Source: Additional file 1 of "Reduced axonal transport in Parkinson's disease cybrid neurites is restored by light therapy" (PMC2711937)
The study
The authors use human cybrid cells, made by fusing platelets from Parkinson's disease (PD) patients or disease-free controls (CNT) with SH-SY5Y neuroblastoma cells lacking mitochondrial DNA. They differentiate them into neuron-like cells, film mitochondria in the processes, and test the effect of a brief exposure to 810 nm near-infrared laser light.

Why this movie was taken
It is the PD example without laser treatment, one of four movies (PD and CNT, with and without light). It shows one process of a PD63 cybrid cell (passage 25) after 12 days in 6 nM staurosporine. Mitochondria are labelled with MitoTracker CMXRos (MitoTracker Red), shown as bright signal on black. Single panel, widefield epifluorescence, cells held at 37°C. Standard recordings took one image every 3 s for 2 min; this file has only 8 frames, so its exact interval and span are unsure. No clock, scale bar or direction of the cell body is marked in the frames.

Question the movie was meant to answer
Do individual mitochondria in this untreated PD process move, and if so which ones, how far, how steadily and in which direction along it?

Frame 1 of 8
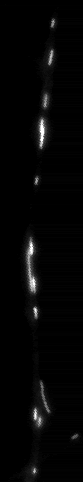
This is one process of a neuron-like cell, and the mitochondria in it supply ATP locally, far from most of the cell's biosynthesis. In neurons generally, kinesin-1, coupled through Miro and TRAK adaptors, carries mitochondria toward microtubule plus ends and dynein carries them back, while anchors hold many in place. Both motors burn ATP, so poor respiration could slow the traffic that distributes it. The cybrid tests this by placing patient mitochondrial DNA in an SH-SY5Y nuclear background; without laser treatment, the recording gives baseline transport in this PD line.

The mitochondria now lie mostly in single file, as short rods and puncta separated by long empty stretches, so any that travel should be easy to follow. One longer profile has bright ends joined by a dimmer middle, which could be one elongated mitochondrion or several overlapping. Lower down, a thin, dimmer mitochondrion angles away from the main row beside a closely spaced pair, and another lies farther out on that side; they probably occupy a branch or crossing neurite. CMXRos loads according to membrane potential but is then largely retained, so brightness also reflects thickness and focus, not just current potential. A single frame cannot separate moving from docked mitochondria, and without the cell body's position, anterograde and retrograde remain unassigned.

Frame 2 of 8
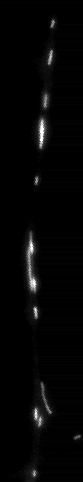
Most mitochondria in this process stay put over the interval: the row of rods and puncta above the long profile holds its positions and spacing, as expected if they are docked or their motors are not engaged.

The clearest change is in the long profile, whose upper tip now reaches farther along the process as a thin, dim extension, while its lower end and bright upper portion stay nearly in place. A motor could be drawing out the tip of one anchored mitochondrion, or a slender mitochondrion could be sliding out from beneath a stationary one; two frames cannot decide which.

Lower down, the angled mitochondrion and the neighbouring pair shift slightly sideways, more like sway of the neurite than travel along microtubules. The lone outlying mitochondrion moves a little farther from the main row, and the lowest punctum shifts slightly down the process. Both steps are small and could be local jitter, so neither yet shows sustained transport.

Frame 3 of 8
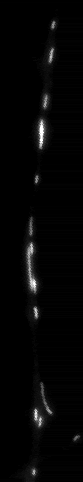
One mitochondrion has left its neighbours and is travelling up the process: a slender, dim rod now lies clear of the long profile, with a dark gap behind it. Its leading tip has advanced in the same direction as in the last interval, but faster, by about three quarters of the rod's length. The rod is longer than the extension that protruded before, so its rear part had probably lain over the docked mitochondrion. The region it left has dimmed while the rest of the long profile stayed in place, which favours a mobile mitochondrion sliding out from beside a docked one. Fission of a connected tip remains possible, because widefield cannot resolve whether the two were joined. A motor on microtubules is the probable driver, but kinesin or dynein cannot be assigned without knowing where the cell body lies.

Most other mitochondria in the row stay put. The second rod from the upper end, however, shifts the same way by about a seventh of its length, while its neighbours on either side move slightly the other way, so this is not sway of the whole process along its axis. It could be a short motor-driven step. The lowest punctum and the outlying mitochondrion have partly reversed their earlier shifts, so those look like local jitter.

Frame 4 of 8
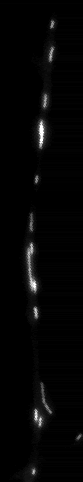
The slender mitochondrion that left the long profile is still travelling up the process, now for a third interval in the same direction but much more slowly than in the last one. Both its ends advance together by roughly a fifth of its length, widening the gap behind it while its length hardly changes and its total signal holds. That is translation of an intact rod, as expected if motors keep it engaged with a microtubule. Repeated one-way movement also makes diffusion or tug-of-war jitter unlikely. It still has an empty stretch to cross before the next small mitochondrion.

The second rod from the upper end shifts a little farther the same way, a smaller step than before, partly shared with its neighbours and so partly sway. The long profile stays in place, but the compact bright body at its lower end is becoming shorter: its upper edge has drawn down while its lower edge has not retreated. This could be early rounding or a change of tilt. Most of the row and the close pair hold their positions. One organelle therefore makes a long run while most neighbours do not, so transport is probably regulated mitochondrion by mitochondrion, through motor engagement or anchoring, rather than by drift of the whole process. The outlying mitochondrion shifts away from the row again, after its earlier reversal, so it still shows no steady run.

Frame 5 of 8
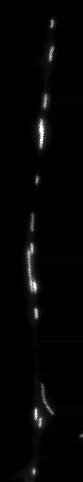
The travelling mitochondrion has stopped, or nearly so. After three intervals of uneven one-way advance, fast and then slow, the slender rod keeps its distance from the small mitochondrion ahead and the long profile behind, so it has halted in open process rather than against a neighbour. Its motors have probably disengaged or met a local anchor or opposing motor; one interval cannot tell a brief pause from docking.

The long profile now reads more clearly as a thin, elongated mitochondrion with a shorter one lying beside each end. That weakens the idea of a single organelle with bright ends and makes it more likely that the runner slid past docked neighbours.

The outlying mitochondrion moves away from the row for a second interval, roughly along its own long axis, and is now cut by the field edge. This looks more like transport than jitter, though its earlier reversal leaves that open. The angled mitochondrion's outer tip also shifts outward slightly, but sway could explain it. The second rod from the upper end holds its new position and the rest of the row stays put.

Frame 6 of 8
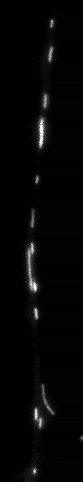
The travelling mitochondrion is moving again, so its halt in the last interval was a pause, not lasting docking. Both ends of the slender rod advance up the process by roughly a fifth of its length, in the same direction as before, while the neighbouring mitochondrion behind it stays fixed. Its length is essentially unchanged, so the whole organelle is again being carried. Run, pause and run in one direction fits motors that briefly detach, or meet an obstacle or opposing motor, and then re-engage with the same motor type dominant. In zebrafish sensory axons, mitochondria likewise mostly resume their original direction after a pause (PMC6579510), and frequent pauses are characteristic of mitochondria in axons (PMC8077471), so this pause alone is not evidence of a PD defect.

The compact mitochondrion at the lower end of the long profile continues to shorten from above while its lower end stays put. The rest of the long profile, the close pair and most of the upper row remain in place. The outlying mitochondrion, still cut by the field edge, shows no clear further departure, which weakens the case for a steady run. The small sideways shifts of the angled mitochondrion and lowest punctum still look like sway.

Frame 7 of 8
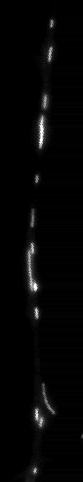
The travelling mitochondrion has paused again: the slender rod holds its position and length, still short of the small mitochondrion ahead and clear of the one behind. Its path so far is a run of three intervals, a pause, one further step and a second pause, with no visible reversal. One motor type therefore probably dominates but engages intermittently, although anchoring or an opposing motor could also interrupt it. Whether this pause becomes lasting docking is undecided.

While the runner rests, the bright upper mitochondrion extends its upper tip toward the next rod and narrows the gap between them, while its lower end stays fixed. The new tip is dimmer than the body. A motor may be drawing out one end of an anchored organelle, or a thinner mitochondrion may be sliding out from beneath it, as the runner seemed to do earlier; the two cannot yet be told apart.

The outlying mitochondrion slips farther out, leaving only a trace at the field edge. That partly restores the case for slow, irregular transport away from the row, but with most of it out of view, neurite sway remains possible.

The close pair and the whole angled mitochondrion shift slightly to the same side, and the latter keeps its bend. This shared displacement fits flexing of the neurites better than independent transport. The long profile and the rest of the upper row remain in place.

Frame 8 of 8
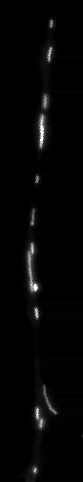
The travelling mitochondrion's leading tip stays paused for a second interval, still short of the small mitochondrion ahead. Its trailing end draws up by about a tenth of the rod's length and brightens, so the rod compacts slightly or tilts rather than travels. It has probably lost productive motor engagement or met an anchor, but the movie ends too soon to tell a long pause from docking.

The bright upper mitochondrion's extended tip persists, advancing a little more and brightening, so the last interval's extension was not a flicker. The gap to the next rod is now little more than half what it was at the start, but they have not visibly touched.

The angled mitochondrion shifts slightly outward, its outer tip moving farther from the row and its inner end following, while the close pair beside it barely moves sideways. Flexing of the whole process is therefore less likely for this step; local movement of its branch or a short slide along it would both fit. The outlying mitochondrion has almost left the field.

Overall, one mitochondrion in this untreated PD process makes a clear, stop-and-go run in one direction, while most stay docked, idle or make only short shifts. Without the cell body's position, its direction remains unassigned, and this recording alone cannot show that PD mitochondrial DNA reduces transport.

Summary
Neuron-like cells distribute mitochondria along their processes with microtubule motors, while anchors or disengaged motors hold others where they are. In this untreated PD process most mitochondria stayed in place, probably as fixed local sources of ATP, and one clearly travelled. In frames 1–2 a slender mitochondrion began to emerge from the long profile. By frame 3, after its largest step, it was clear of its neighbours, and it advanced more slowly into frame 4. It paused in frame 5, took another step in frame 6, then kept its leading tip in place through frames 7–8. Once free, its total signal hardly changed and its length held until a slight shortening in frame 8, so an intact organelle was probably carried by motors that engage intermittently. The second rod from the upper end made a short shift in the same direction in frames 3–4 and then held. From frame 6 the bright upper mitochondrion extended its tip the same way. The outlying mitochondrion moved irregularly away and had almost left the field by frame 8. The angled mitochondrion bent more through frame 4, then shifted outward. Because the frame interval is uncertain, only this order of events is secure, not speeds or pause durations. CMXRos shows position here, but brightness cannot be read as current membrane potential.

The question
The movie answers this partly. One mitochondrion clearly travels: the slender rod from the long profile, whose leading tip advances about one and a half rod lengths up the process (frames 1–6). It is unsteady: its successive steps into frames 2, 3 and 4 are about a third, three quarters and a fifth of its length, followed by a pause in frame 5, a step of a fifth in frame 6 and a pause in frames 7–8, with no visible reversal. The second rod from the upper end shifts about a quarter of its length the same way and stops. The outlying mitochondrion also moves outward, with one early reversal, but neurite movement could explain it, as it could the angled one. The rest show no sustained travel. Anterograde or retrograde cannot be assigned without the cell body, and distance and speed need a scale and frame interval. One process cannot show a PD deficit.

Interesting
The mitochondrion at the lower end of the long profile shortens gradually, mainly over frames 3–6, and ends compact and round: its upper edge draws down by about a third of its starting length while its lower edge holds. It could be rounding, early fragmentation or tilting out of focus; the continued sharpness of its neighbours makes a general focus change unlikely. Confidence is moderate for the shape change and low for its cause; z-stacks with a matrix-targeted fluorescent protein and a potential-sensitive dye would separate these, and dim-light controls would test phototoxicity.

The runner apparently slid out from beside a docked mitochondrion, suggesting that motor engagement is set organelle by organelle. Confidence is moderate, since fission from the long profile remains possible. Photoactivating single mitochondria would test continuity, and imaging tagged Miro, TRAK or syntaphilin would test regulation.

The bright upper mitochondrion extends its upper tip toward its neighbour, most clearly in frames 7–8, and nearly halves the gap while its lower end stays fixed and its middle dims slightly. This could be a motor pulling out a tip, perhaps before contact or fusion, or a hidden organelle emerging as the runner did. Confidence is high that the tip extends and low for the cause; longer super-resolution recordings with matrix photoactivation would show whether contents mix.

